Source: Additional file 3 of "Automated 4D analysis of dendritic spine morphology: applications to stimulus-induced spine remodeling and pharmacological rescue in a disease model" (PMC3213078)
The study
The authors develop an automated 3D method for detecting, measuring and tracking dendritic protrusions (spines and filopodia) in fixed and live cultured hippocampal neurons, and use it in live cells to study acute treatment with the neurotrophin BDNF.

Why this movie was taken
It is a close-up example from the live BDNF experiments. A cultured rat hippocampal neuron, 12 days in vitro, expresses Lifeact-ruby, a red fluorescent actin-binding peptide, shown here in greyscale (brighter means more label). It was starved of supplement for 1 h, then given 100 ng/ml BDNF immediately before imaging. Confocal z-series (0.15 µm steps, 60X objective) were taken every 5 min for 1 h at 37°C; the file has 12 frames. Single panel, no printed clock or scale bar; how the z-series was projected for the movie is not stated. The caption singles out a long protrusion at right, with a head much wider than its neck, and neighbouring protrusions without a widened tip.

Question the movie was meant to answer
How does each protrusion behave over the hour in BDNF, and is its behaviour related to its shape?

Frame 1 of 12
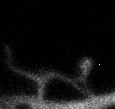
This is a stretch of dendrite from a young hippocampal neuron, with the actin-rich protrusions it uses to contact axons. At 12 days in vitro, such dendrites typically carry both filopodia, thin and exploratory, and spines, whose heads usually house an excitatory synapse. Actin supports both: polymerization at filament ends pushes membrane outward, while disassembly and rearward flow allow retraction, and a branched, continually turning-over network fills a spine head. In other work, BDNF acting through TrkB alters actin regulators such as Rac, Cdc42 and cofilin, so the experiment asks whether protrusions of different shape respond differently.

BDNF has only just been added, so this frame is close to a starting state. The long protrusion already has a bulbous head on a much fainter, thinner neck, and its strong Lifeact-ruby signal fits an actin-rich head, though greater thickness also adds signal. Beside it three headless strands meet above the shaft: a short stalk standing on the dendrite, a long, thin, bent process reaching away, and a strand arching back to the base of the headed protrusion. The long process and the arch carry equal signal and the stalk about twice as much, so the first two may be one long filopodium touching a separate, stouter stalk, but a branched filopodium on that stalk would look similar. Synapses are unlabelled, so contact with axons is unknown.

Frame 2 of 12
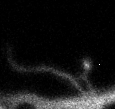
The dendrite has lost the short stalk within about five minutes, while the long process that met it survives. That process now runs without a break from the shaft beside the headed protrusion's base to its far tip, so the distal strand and the arch are probably one long filopodium. The stalk was probably a separate short filopodium touching it, withdrawn as its actin disassembled or flowed rearward; a lost second root, or a stalk that moved out of the imaged depth, is also possible. The long filopodium has bowed away from the shaft where the stalk met it, as expected if a tether let go, while its tip barely moved.

The headed protrusion stays in place on its thin neck, but its head is narrower, with Lifeact-ruby concentrated in a small core, suggesting actin rearrangement without withdrawal. With no untreated comparison, neither change can be credited to BDNF.

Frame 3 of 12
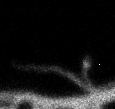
The long filopodium is shortening from its far end. Its upturned distal segment is gone, about a fifth of its visible length, and the remainder runs straighter, with a faint tapering tip. Net loss of tip actin, when rearward flow and disassembly outpace polymerization, would explain this. The tip could instead have swung out of the imaged depth, but straightening of the remaining process suits it being pulled in or losing a distal attachment.

The filopodium's root has also closed the gap to the headed protrusion's neck, so the two now meet the shaft at nearly one point, perhaps because the shaft membrane between them has bulged outward or the root has slid along it.

The headed protrusion keeps its place and length. Its compact Lifeact-ruby core has dispersed into a dimmer, slightly taller head, while the neck is easier to follow. Actin is probably being redistributed within a persistent structure, though focus could contribute to the dimming. So far, the headless process changes length more.

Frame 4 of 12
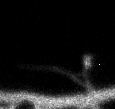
The long filopodium is losing actin label along its whole length while keeping its course. Lifeact-ruby is much weaker from root to tip, and the far end fades out a little sooner, so any further shortening is small. A thinner process or fewer filaments in it would explain this. Bleaching alone would not, because the shaft stays about as bright and the nearby head brightens, but part of the filopodium leaving the imaged depth could.

The headed protrusion goes the other way. Its head has regained signal and become taller and fuller, while its neck has dimmed, widening the contrast between them. Filaments are probably reassembling in the head after the dispersal seen in the last interval, so that dimming looks like a reversible fluctuation, not the start of withdrawal.

The two processes now appear to share a short stem above the shaft, though overlap within the projection could give the same appearance.

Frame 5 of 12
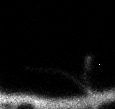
Both protrusions now lose Lifeact-ruby signal together, and the shaft beneath them dims by roughly a sixth while it brightens farther along, so the dendrite has probably tilted or shifted in depth. The headed protrusion keeps its height, but its head has fallen to well under half its signal and narrowed into a column that tapers into a barely visible neck. Its actin network may have thinned again without withdrawal, a second fall after the recovery I described.

The long filopodium fades further along its whole length and ends slightly closer to its root, about a tenth shorter. Some tip retraction is likely, but a very thin end could simply have dropped below detection. Its path is otherwise unchanged, and the two processes converge on a small brighter mound at the shaft, with less of a shared stem above it.

Because two differently shaped protrusions dimmed at once, and the shaft under them dimmed somewhat too, a change in depth could account for part of the loss, though the protrusions lost far more than the shaft did. The head's earlier brightness swings are therefore weaker evidence for actin turnover, and position and length remain the safer guides.

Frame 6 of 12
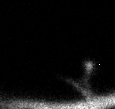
The long filopodium has retracted sharply, losing nearly half its visible length in about five minutes, its fastest shortening so far. Its surviving proximal part is thicker and carries more Lifeact-ruby, as expected if membrane and actin were drawn back toward the root as rearward flow and disassembly outpaced tip polymerization. Because the remainder brightened, general defocus cannot explain the missing end, though the shaft on that side is blurrier, so some of the distal part may have left the imaged depth.

The headed protrusion keeps roughly its length above the shaft; its apparent descent is shared with the dendrite and so is drift. Its actin has gathered into a compact, rounded head on a dimmer neck, recovering from the tapered column of the last interval. Better focus may contribute, but the change in shape also suggests filament rearrangement. The headed protrusion thus remodels while persisting as the headless one withdraws, though one pair cannot show that shape or BDNF is the cause.

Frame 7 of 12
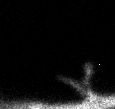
The long filopodium has stopped retracting. Its tip is almost where it was, but the distal part, a faint taper five minutes ago, is now thicker, carries more Lifeact-ruby and ends more bluntly. Polymerization at the tip has probably caught up with rearward flow and disassembly, refilling the process with filaments. Any extension is too small to separate from the recovered signal, and better focus may contribute.

The headed protrusion has lost its compact, rounded head. Its actin now spreads along a dimmer column, brightest low down toward the neck, while the neck carries more signal, so the two are less distinct. Its length is nearly unchanged once the dendrite's slight drift is allowed for. Because the filopodium brightened alongside it, uniform defocus is unlikely, and redistribution between head and neck fits better, though tilting could contribute.

At their shared base, the shaft now rises as a brighter wedge, probably local actin and membrane accumulation, with overlap of the two roots as an alternative.

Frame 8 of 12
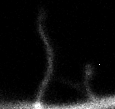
The dendrite now has a second long, headless filopodium, not visible five minutes ago, rising from the shaft well away from the older pair and reaching nearly three times the headed protrusion's height. Its root sits on a compact Lifeact-ruby spot where the shaft already held a brighter patch in the last frame, and within about a head's width of where the short stalk stood at the start. An actin-rich site may therefore produce filopodia repeatedly here; in other dendrites, small shaft actin patches are preferred sites of filopodial outgrowth (PMC6669925). Tip polymerization would push the membrane outward, but an existing filopodium, even the old stalk's, swinging back into the imaged depth would look similar. Its faint, blurred tip may have been moving during the scan.

The older filopodium is reduced to a barely detectable trace along its previous course. It has lost actin or left the imaged depth, so the refilling I described did not last. The wedge at its root has subsided too.

The headed protrusion is dimmer but nearly as long, with its head distinct again from a thin, bent neck. It persists while headless neighbours come and go.

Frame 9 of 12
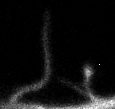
The new filopodium has shifted its base while keeping its height. It now meets the shaft well to the far side of the actin spot, away from the headed protrusion, and runs obliquely before bending sharply into a straighter upright segment. Its root may have slid along the shaft, as filopodial bases can when the underlying actin and membrane move. Alternatively, its proximal part lay against the shaft and peeled away, which would lengthen the visible process without tip growth. A dimmer shaft patch remains near the former root, so my suggestion that this actin site seeded the filopodium is now doubtful.

The headed protrusion holds its position and length while Lifeact-ruby returns strongly to a rounded head above a narrower neck, consistent with renewed filament accumulation. The older filopodium also becomes clearer along the same course without evident extension, so it had not disappeared. Because these neighbours brighten together, focus may contribute, but it cannot explain the new filopodium's bend and displaced root.

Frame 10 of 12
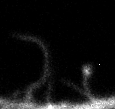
The new filopodium is sweeping and bending with little net shortening. Its distal third, upright five minutes ago, now curls over away from the headed protrusion, so its lost height is mostly bending; its traced length falls by only about a tenth. Actin-driven movement near the base, or slackening of a thin, weakly anchored process, could do this.

Its main root has shifted partway back toward the headed protrusion, leaving a faint stub near the previous root. A second faint strand drops straight from the upright part to a bright Lifeact-ruby spot in the shaft. That spot lies about a head's width nearer the headed protrusion than the dim patch of five minutes ago, so actin has either gathered at a new site or the patch has shifted, and it need not be the spot where the filopodium first stood. The strand could be a separate short filopodium arising there, or one process caught in several positions during the z-scan, which would also explain the stub. Steady one-way sliding of the root, which I suggested last time, now looks unlikely.

The headed protrusion keeps its length while its actin gathers into a rounder head on a clearer neck. The older filopodium is fainter on the same course.

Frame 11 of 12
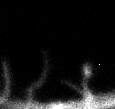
The second filopodium is withdrawing from its far end. Its curled distal part is gone, roughly two-fifths of its traced length, while the proximal course and root hardly move and the upright portion fades toward the tip. Disassembly and rearward flow outpacing tip polymerization would do this, as in the older filopodium, though the curl could have swung out of the imaged depth. The faint strand to the shaft's actin spot has vanished too, so it was either a short-lived filopodium or a scan-motion trace.

Meanwhile a third upright, headless process stands farther from the headed protrusion, beyond the earlier stub. It has probably grown out within five minutes, but could have swung into view.

The shaft's actin spot has spread into a broad, intense patch, several times longer than before, between the second filopodium's root and the headed protrusion, and Lifeact-ruby also rises strongly in a wedge at the headed protrusion's base. Actin may be accumulating in the shaft itself, though shaft movement or focus may contribute; neither accumulation lies under the third process. The headed protrusion keeps its length, with a slightly taller, less sharply peaked head. The older filopodium is stable and slightly clearer.

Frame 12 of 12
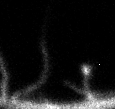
The second filopodium is long again, its faint, tapering distal part reaching about twice its previous height above the shaft. Tip polymerization may have overtaken rearward flow within five minutes, but a thin tip swinging back into the imaged depth would look the same, so the withdrawal I described was either quickly reversed or only apparent. Its visible root has returned to the far side, near the third process, and a faint veil of signal fills the angle between its slanting base and the shaft, as if the base lay in several positions during one scan; peeling off and settling back onto the shaft would do this. The third process also reaches farther while leaning outward, until the field edge cuts it off.

The headed protrusion keeps its length while Lifeact-ruby gathers into a compact, rounded head, its brightest so far, on a clear neck. The wedge at its base shrinks only partly, while the broad shaft patch contracts and dims. The older filopodium is slightly stronger, but little changed in length.

Over the hour, the headed protrusion remodelled its actin while persisting, and headless ones changed length, course or root more. This fits a link between shape and motility, but without an untreated comparison it cannot show BDNF's effect.

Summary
Actin turnover probably drives this dendrite's protrusions: polymerization at filament ends extends them, disassembly and rearward flow allow withdrawal, and a remodelling network fills the head. Counting from the first scan after BDNF, a short stalk disappeared by 5 min, probably a filopodium withdrawing. The long filopodium beside the headed protrusion lost its distal segment by 10 min, faded at 15–20 min and lost about half its remaining length by 25 min. It ended at roughly a third of its starting length, its signal waning and returning. A second filopodium appeared by 35 min, close to where the stalk had stood, shifted its root, curled at 45 min, looked about two-fifths shorter at 50 min and was long again at 55 min. A third stood beyond it from 50 min. The headed protrusion meanwhile kept its place, its length staying within about a tenth of its average, while Lifeact-ruby in its head repeatedly spread out and gathered again, finishing in a compact, rounded head on a clear neck. Some brightness changes reflect depth: at 20 min the shaft under the pair dimmed with them.

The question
The movie answers this partly. The headed protrusion persisted with little length change (compare frames 1, 4, 7, 9 and 12), remodelling mainly its head. The headless ones shortened (frames 3 and 6), disappeared (frame 2), or appeared, bent and changed apparent length (frames 8–12). Within this field, a widened head therefore went with stability and a thin, headless form with motility. However, the older filopodium changed little in length after frame 6, so headless processes also pause, and in a companion BDNF movie a stubby spine also stays in place, so a head on a thin neck is not the only stable form. One headed protrusion cannot establish a general relationship, and processes leaving the imaged depth could mimic retraction or growth. Without pre-BDNF or untreated frames here, and with BDNF in both companion movies, none of this behaviour can be attributed to BDNF.

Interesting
1. The headed protrusion's head and neck were less distinct at 20 and 30 min, with a compact head at 25 min and a clear one again by 40 min, at nearly constant length. Head actin may turn over within a stable scaffold, so shape class could depend on sampling time. Confidence is moderate, because focus and tilt contribute. A membrane or cytosolic fill imaged with Lifeact, plus photobleaching recovery, would separate volume from actin.

2. A Lifeact-ruby wedge rose where the headed protrusion and older filopodium meet the shaft at 30 min, was gone by 35 min, and rose again at 50 min, fading only partly by 55 min. It could be a shared actin reservoir, or overlapping roots. Confidence is low. Faster imaging with a membrane marker, and local photoactivation of actin, would test whether it supplies either protrusion.

3. A shaft actin patch lay under the second filopodium's first root, near the lost stalk's site, at 30–35 min. A bright spot lay nearer the headed protrusion at 45 min and broadened at 50 min, while the filopodium's root shifted mostly the other way. Patches are preferred sites of filopodial outgrowth in other dendrites, and in mature neurons keep their position for an hour (PMC6669925), so these may be different patches. The filopodium may be weakly attached and peel off the shaft, or several processes may arise nearby. Confidence in the shifts is moderate, in their cause low. Second-by-second volumetric imaging with an adhesion marker could decide.

